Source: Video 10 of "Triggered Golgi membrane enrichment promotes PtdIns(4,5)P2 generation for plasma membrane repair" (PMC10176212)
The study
The authors puncture the large syncytial epidermal cell hyp7 of living young adult C. elegans with a microinjection needle, and use fluorescent markers to follow membrane lipids and organelles while the damaged plasma membrane is repaired.

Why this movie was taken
To follow a plasma membrane lipid and a Golgi marker in the same wounded cell. Both markers are expressed in the epidermis from the col-19 promoter; no mutation or drug treatment is stated. PH::GFP (PH domain of PLC-δ1) reports PtdIns(4,5)P2; TGN-38::tagBFP marks the trans-Golgi network. Top left: PH::GFP in grey, labelled PI(4,5)P2. Top right: TGN-38 in grey. Bottom left: merge, PH::GFP green, TGN-38 red, overlap yellow. Bottom right is empty. Single confocal plane, every 30 s for about 70 min; clock in h:min:s. Filming is after wounding; the delay between puncture and clock zero is not stated, and the wound is not labelled. Scale bar 10 µm.

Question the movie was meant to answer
How are the two markers distributed after needle wounding, does this change over time, and how do they relate to each other?

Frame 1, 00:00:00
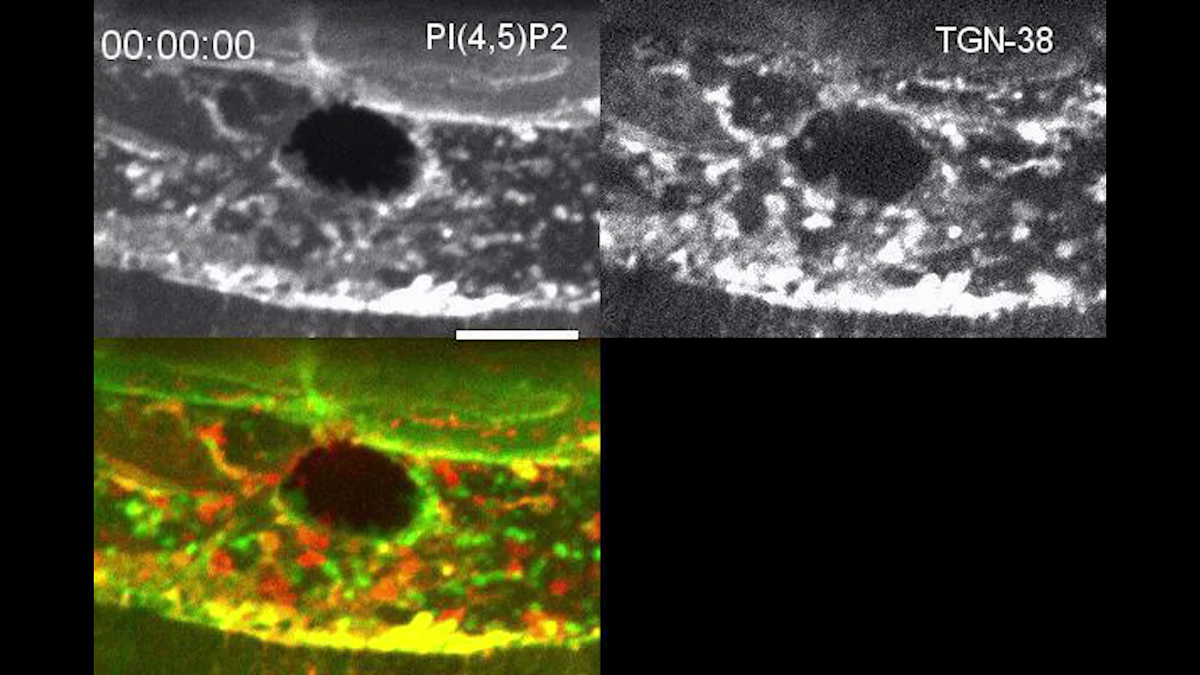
The epidermal syncytium hyp7 is a thin, multinucleate cell under the cuticle, so a needle puncture opens a very large shared cytoplasm that must be sealed off. Normally PtdIns(4,5)P2 is concentrated on the inner leaflet of the plasma membrane, where it helps anchor actin and supports exocytosis and endocytosis. The trans-Golgi network, dispersed as many small stacks in adult hyp7 (PMC10864233), sorts cargo and membrane toward the surface and endosomes. The movie asks whether either pool is redistributed at the wound, and whether the two move together.

At clock zero the cell has an oval region, about 10 by 7 µm, that excludes both markers. It lies against a smooth PH::GFP-bearing band that is probably the seam; the bright border of the cytoplasm on the opposite side is the lateral edge referred to here. The oval is probably the wound: the unwounded epidermis in the same study shows nothing like it, though a large vacuole could look similar in a single plane. PH::GFP already lines parts of its rim, most strongly on one side. PH::GFP also marks cytoplasmic puncta, but unwounded epidermis has these throughout, so they do not by themselves indicate a response. TGN-38 forms coarser clusters, some close to the rim, mostly separate from the PH::GFP puncta. The two coincide mainly along the lateral edge, where saturation or autofluorescence could exaggerate overlap. With no pre-wound frame, I cannot yet say that either marker has been recruited.

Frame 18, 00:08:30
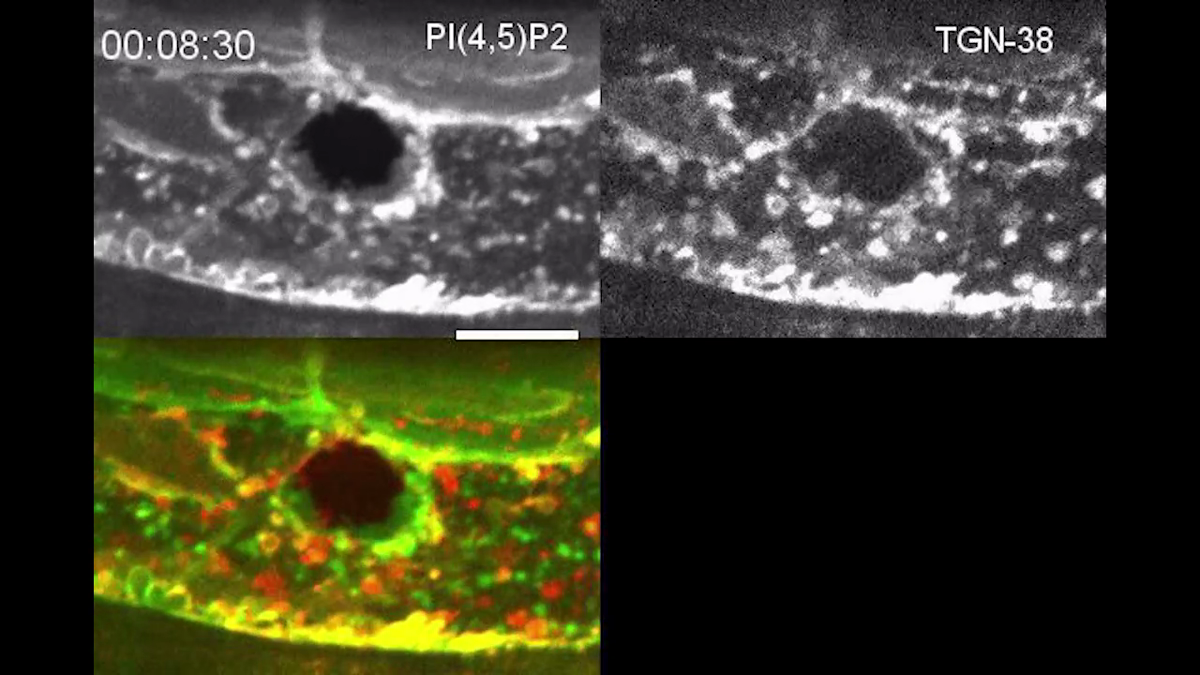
The cell is advancing a PtdIns(4,5)P2-bearing zone into the presumed wound, while most trans-Golgi membrane stays outside it. The PH::GFP-free area narrows gradually by roughly a fifth, from about 53 to 41 µm², and a fainter PH::GFP band now lies inside the bright rim. The TGN-38-free area falls only about half as much, so the gap between the two boundaries widens, which argues against simple focus drift. PH::GFP also builds up along one side of the rim, so accumulation at the border is now supported, though unevenly. TGN-38 rises modestly along parts of the border too, while the cytoplasm farther away fades, so a weaker Golgi response may already be starting. The inner band is probably new or spreading plasma membrane, or a thin cytoplasmic sheet that excludes Golgi; one plane cannot separate these, nor fusion of vesicles from lateral membrane flow.

Ring-shaped PH::GFP compartments also become clearer, the largest at the lateral edge and smaller ones near the wound, some of which also carry TGN-38. They could be membrane internalised after injury or swollen endosomes receiving Golgi-derived membrane. Most TGN-38 clusters remain separate from PH::GFP, with no obvious mass movement toward the wound.

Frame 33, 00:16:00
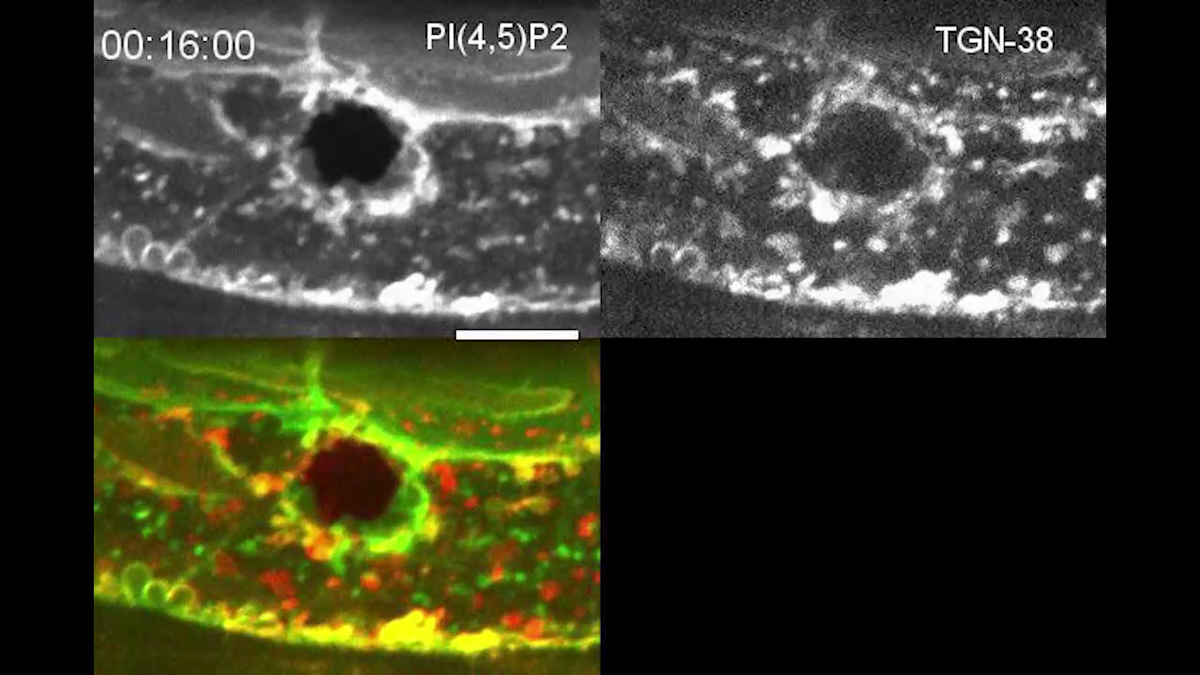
The cell keeps extending its PtdIns(4,5)P2-bearing zone into the presumed wound, and trans-Golgi-marked membrane now gathers more clearly around the border. The PH::GFP-free area shrinks by a further tenth and its edge becomes scalloped, as the inner band advances unevenly. Outside it, PH::GFP thickens into a lumpy collar.

TGN-38 clusters form a more continuous ring around this collar, with the largest mass abutting its rim on the side facing the lateral edge. A ring-shaped compartment carrying both markers keeps its distance of roughly 3 µm from that mass, then loses its hollow centre in the last minutes; it may have collapsed, filled or left the plane. The TGN-38 rise at the border is now plain, because the rest of the cytoplasm fades meanwhile, but it is local and most distant clusters stay put. Golgi-derived membrane may be supplying the border, though its TGN-38 remains outside most of the inner band.

Of three PH::GFP-lined rings at the lateral edge, the two smaller ones now also show TGN-38 outlines and the largest at most a trace, consistent with endosomal mixing of surface and Golgi membrane.

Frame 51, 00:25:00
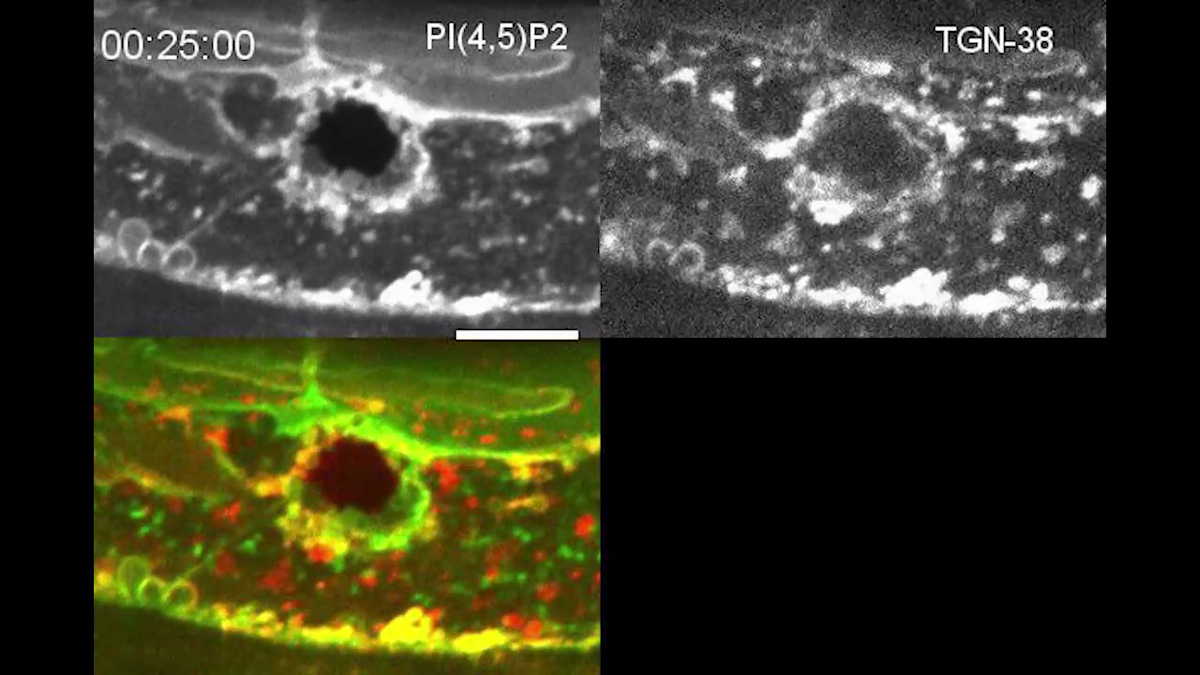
The cell is still closing the PtdIns(4,5)P2-free area while remodelling the border around it. That area shrinks by about a fifth over these nine minutes, from 37 to 29 µm², a steady pace like that since the first minutes, and much of the advance comes from the side facing the lateral edge. The collar there broadens and turns granular, with small rounded compartments packed into it, and a small dark vacuole sits in the thick PH::GFP border on the opposite side. Both suggest active vesicle traffic, but one plane cannot tell membrane being delivered by exocytosis from excess or damaged membrane being internalised.

TGN-38 now forms a more continuous arc around the border. Its large mass flattens and spreads along the collar, so the two markers overlap more there, though the inner PH::GFP band still contains little TGN-38 toward the far flank. This strengthens the case for local Golgi-derived membrane joining PtdIns(4,5)P2-rich membrane at the border, possibly through endosomal intermediates. Most distant clusters remain in place.

At the lateral edge, the largest PH::GFP ring now looks filled, through a change in its contents or a plane grazing its surface; its neighbours stay hollow.

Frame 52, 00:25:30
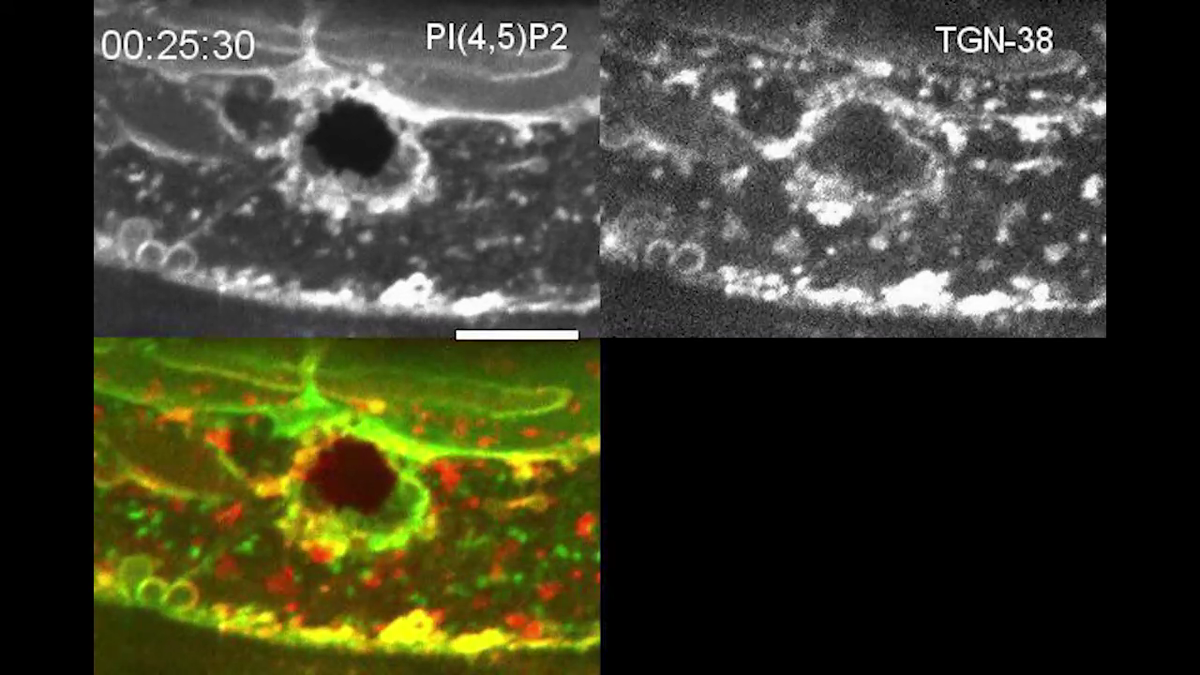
The wound border is essentially steady over these 30 seconds. The PtdIns(4,5)P2-free area keeps its size and scalloped outline, and TGN-38 keeps its arc around the collar, with the large mass still pressed against the side facing the lateral edge. Closure is therefore slow compared with the frame interval, unlike a contractile ring snapping shut, and the shared zone of the two markers is a lasting arrangement, not a brief contact between passing vesicles.

Small cytoplasmic puncta of both markers shift slightly, as expected for ordinary vesicle and Golgi movement, without a clear bias toward the wound. The small vacuole in the thick PH::GFP border persists, so it is a stable compartment on this timescale, not a vesicle caught in the act of fusing. The largest ring at the lateral edge stays filled and its neighbours hollow, so that difference is not single-frame noise.

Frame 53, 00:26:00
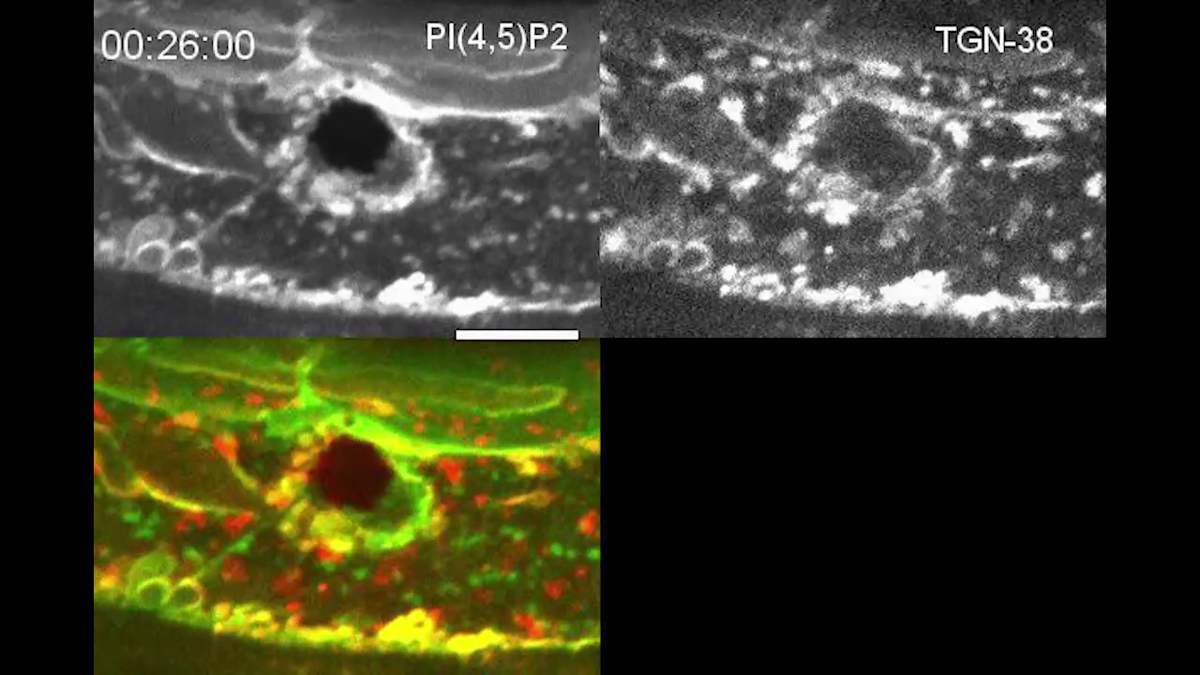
The cell's whole field changes abruptly in this one frame, most simply because the animal has shifted through the focal plane, so little here can be read as repair. Borders beside the wound, at the lateral edge and in the distant cytoplasm all change together, which no local process at the wound would do. The round marker-poor compartment next to the wound loses its clear outline and partly fills with PH::GFP, and the boundary of a larger neighbouring domain sharpens in both markers, as expected if the plane now cuts them at another level. Membrane folding or merging compartments could contribute but are not needed to explain it.

The PtdIns(4,5)P2-free area drops by about a tenth at once, far faster than it had been closing, so that step probably also reflects a different slice through the wound. The arrangement at the border is otherwise kept: the inner PH::GFP band still contains little TGN-38, and TGN-38 remains concentrated around the collar, in an arc more broken into clusters, as expected if separate Golgi or endosomal elements sit there instead of one continuous membrane.

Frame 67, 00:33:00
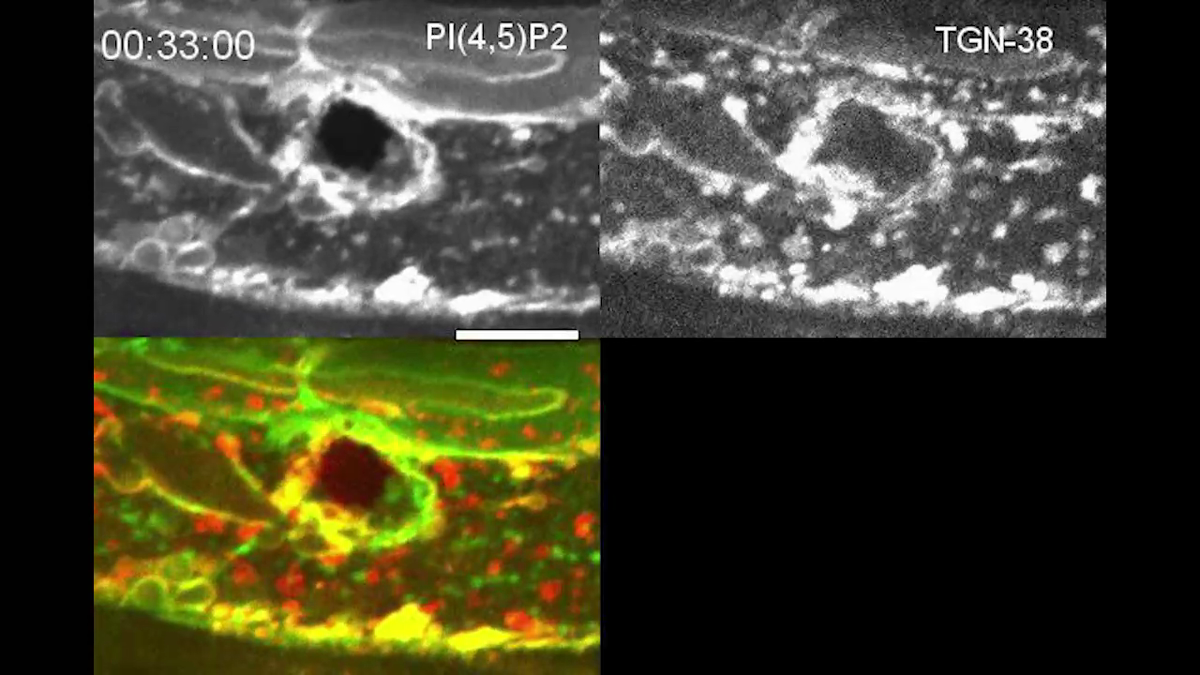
The cell is building up a mixed PtdIns(4,5)P2 and trans-Golgi border around the presumed wound, but part of the change comes from the tissue still settling into a new plane. For the first two minutes borders keep shifting across the field, and most of this interval's loss of PH::GFP-free area, from 26 to 23 µm², happens then; afterwards it hardly changes. TGN-38 nevertheless goes on thickening after the field has settled, joining into a nearly continuous band on the side facing the lateral edge and the adjoining flank, where overlap with PH::GFP increases. The opposite flank remains mainly PH::GFP, so Golgi-derived membrane is joining the border unevenly. Distant clusters show no general migration, so local gathering or fusion of nearby elements is more likely than long-range transport.

Within the collar, a marker-poor compartment opens early and persists, bounded by PH::GFP and partly by TGN-38. It could be a swelling endosome, fused vesicles or a fold of surface membrane, but it appears during the shift and may simply have come into the plane. Small rounded PH::GFP structures appear in the inner band, which still largely lacks TGN-38 toward the opposite flank. That band therefore probably grows from membrane that carries little TGN-38, or from which TGN-38 is retrieved.

The neighbouring domain's sharper boundary persists, as a lasting change of plane would predict.

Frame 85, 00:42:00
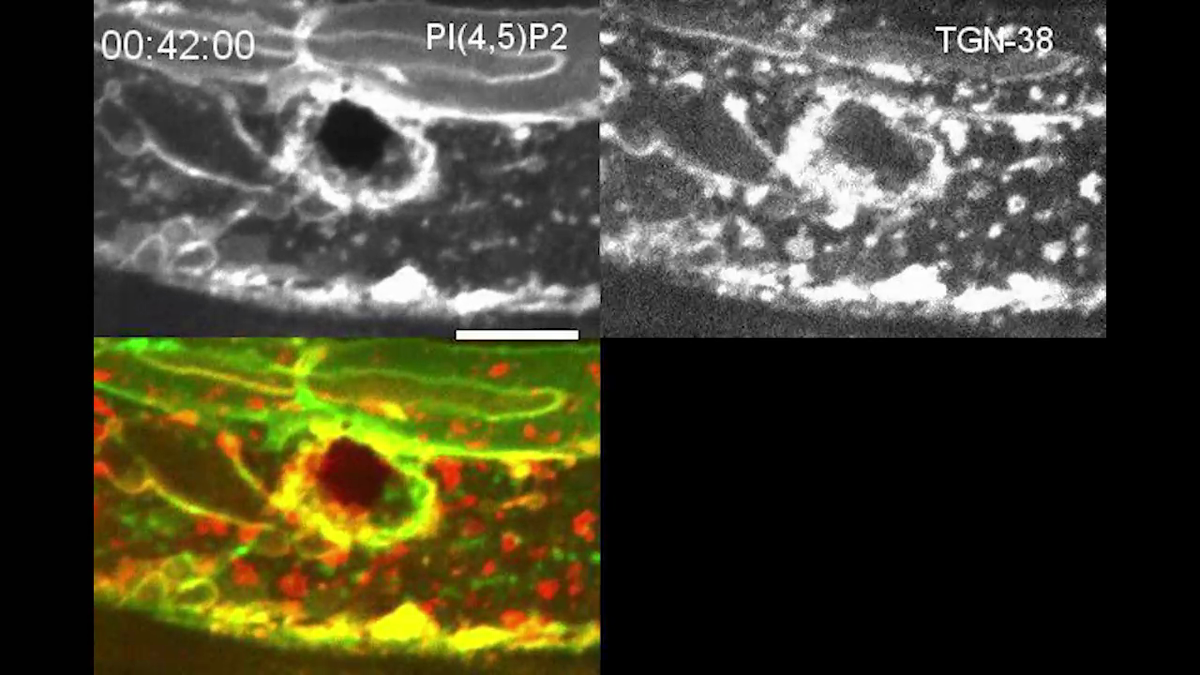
The cell is adding trans-Golgi-marked membrane to more of the wound border, so the TGN-38 and PtdIns(4,5)P2 zones increasingly coincide while closure nearly stalls. On the side facing the lateral edge, the TGN-38 band gradually broadens and fills gaps, and part of it now extends inward almost to the PH::GFP-free area, which barely shrinks. The far flank, previously mainly PH::GFP, also gains TGN-38, making the ring more complete and enclosing a small TGN-38-poor pocket near the probable seam. Distant clusters do not migrate toward the wound, and most keep their brightness, although one brightens into a compact body in place. This is therefore mainly a local build-up, without visible supply from afar.

The inner band no longer excludes TGN-38 everywhere; only its part near the far flank remains mainly PH::GFP. Golgi-derived vesicles may be fusing with the surface, or gathering just beneath it as endocytic and Golgi membrane mix; a single plane cannot distinguish these.

The PH::GFP collar becomes rounder and finely granular. The marker-poor compartment beside it narrows but persists as a membrane-bounded ring, so it has not simply fused away.

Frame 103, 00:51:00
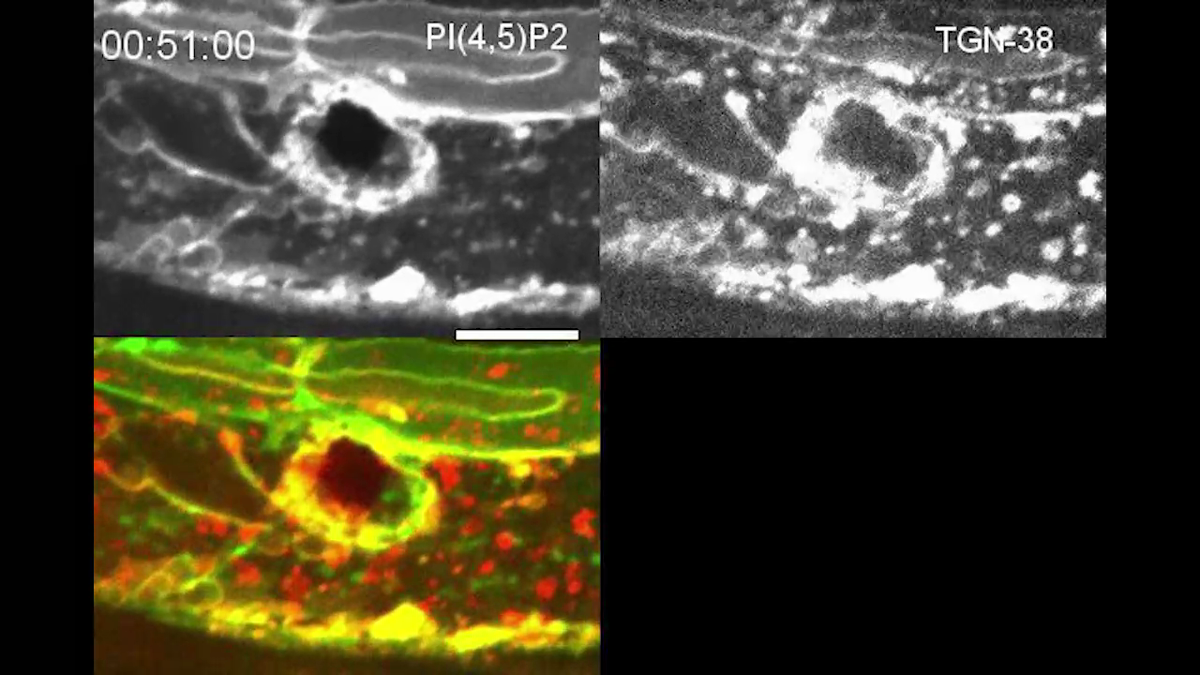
The cell is completing a dense trans-Golgi-marked ring around the presumed wound, while the PtdIns(4,5)P2-free area has stopped shrinking, at about 21 µm² with the same outline. The TGN-38 gain is now small, only slightly more than the brightening of the cytoplasm as a whole, so recruitment is slowing. It is clearest on the side facing the lateral edge, where gaps in the band fill in beside a round cluster that still projects from its outer edge, so overlap with PH::GFP grows there. Inside the opposite flank, part of the inner band still carries PH::GFP with little TGN-38, so the two membrane pools remain incompletely mixed.

On that flank, the small TGN-38-poor pocket stays enclosed throughout. It is probably a swollen endosome or a gap between converging Golgi elements.

Distant clusters stay put, but one that had been solid hollows into a ring early in the interval, then begins to fill again, so Golgi or endosomal elements away from the wound are also remodelling. None visibly moves to the wound, again favouring local gathering. Build-up without closure suggests membrane is accumulating beneath or beside the surface, or that delivery is balanced by retrieval; one plane cannot tell which.

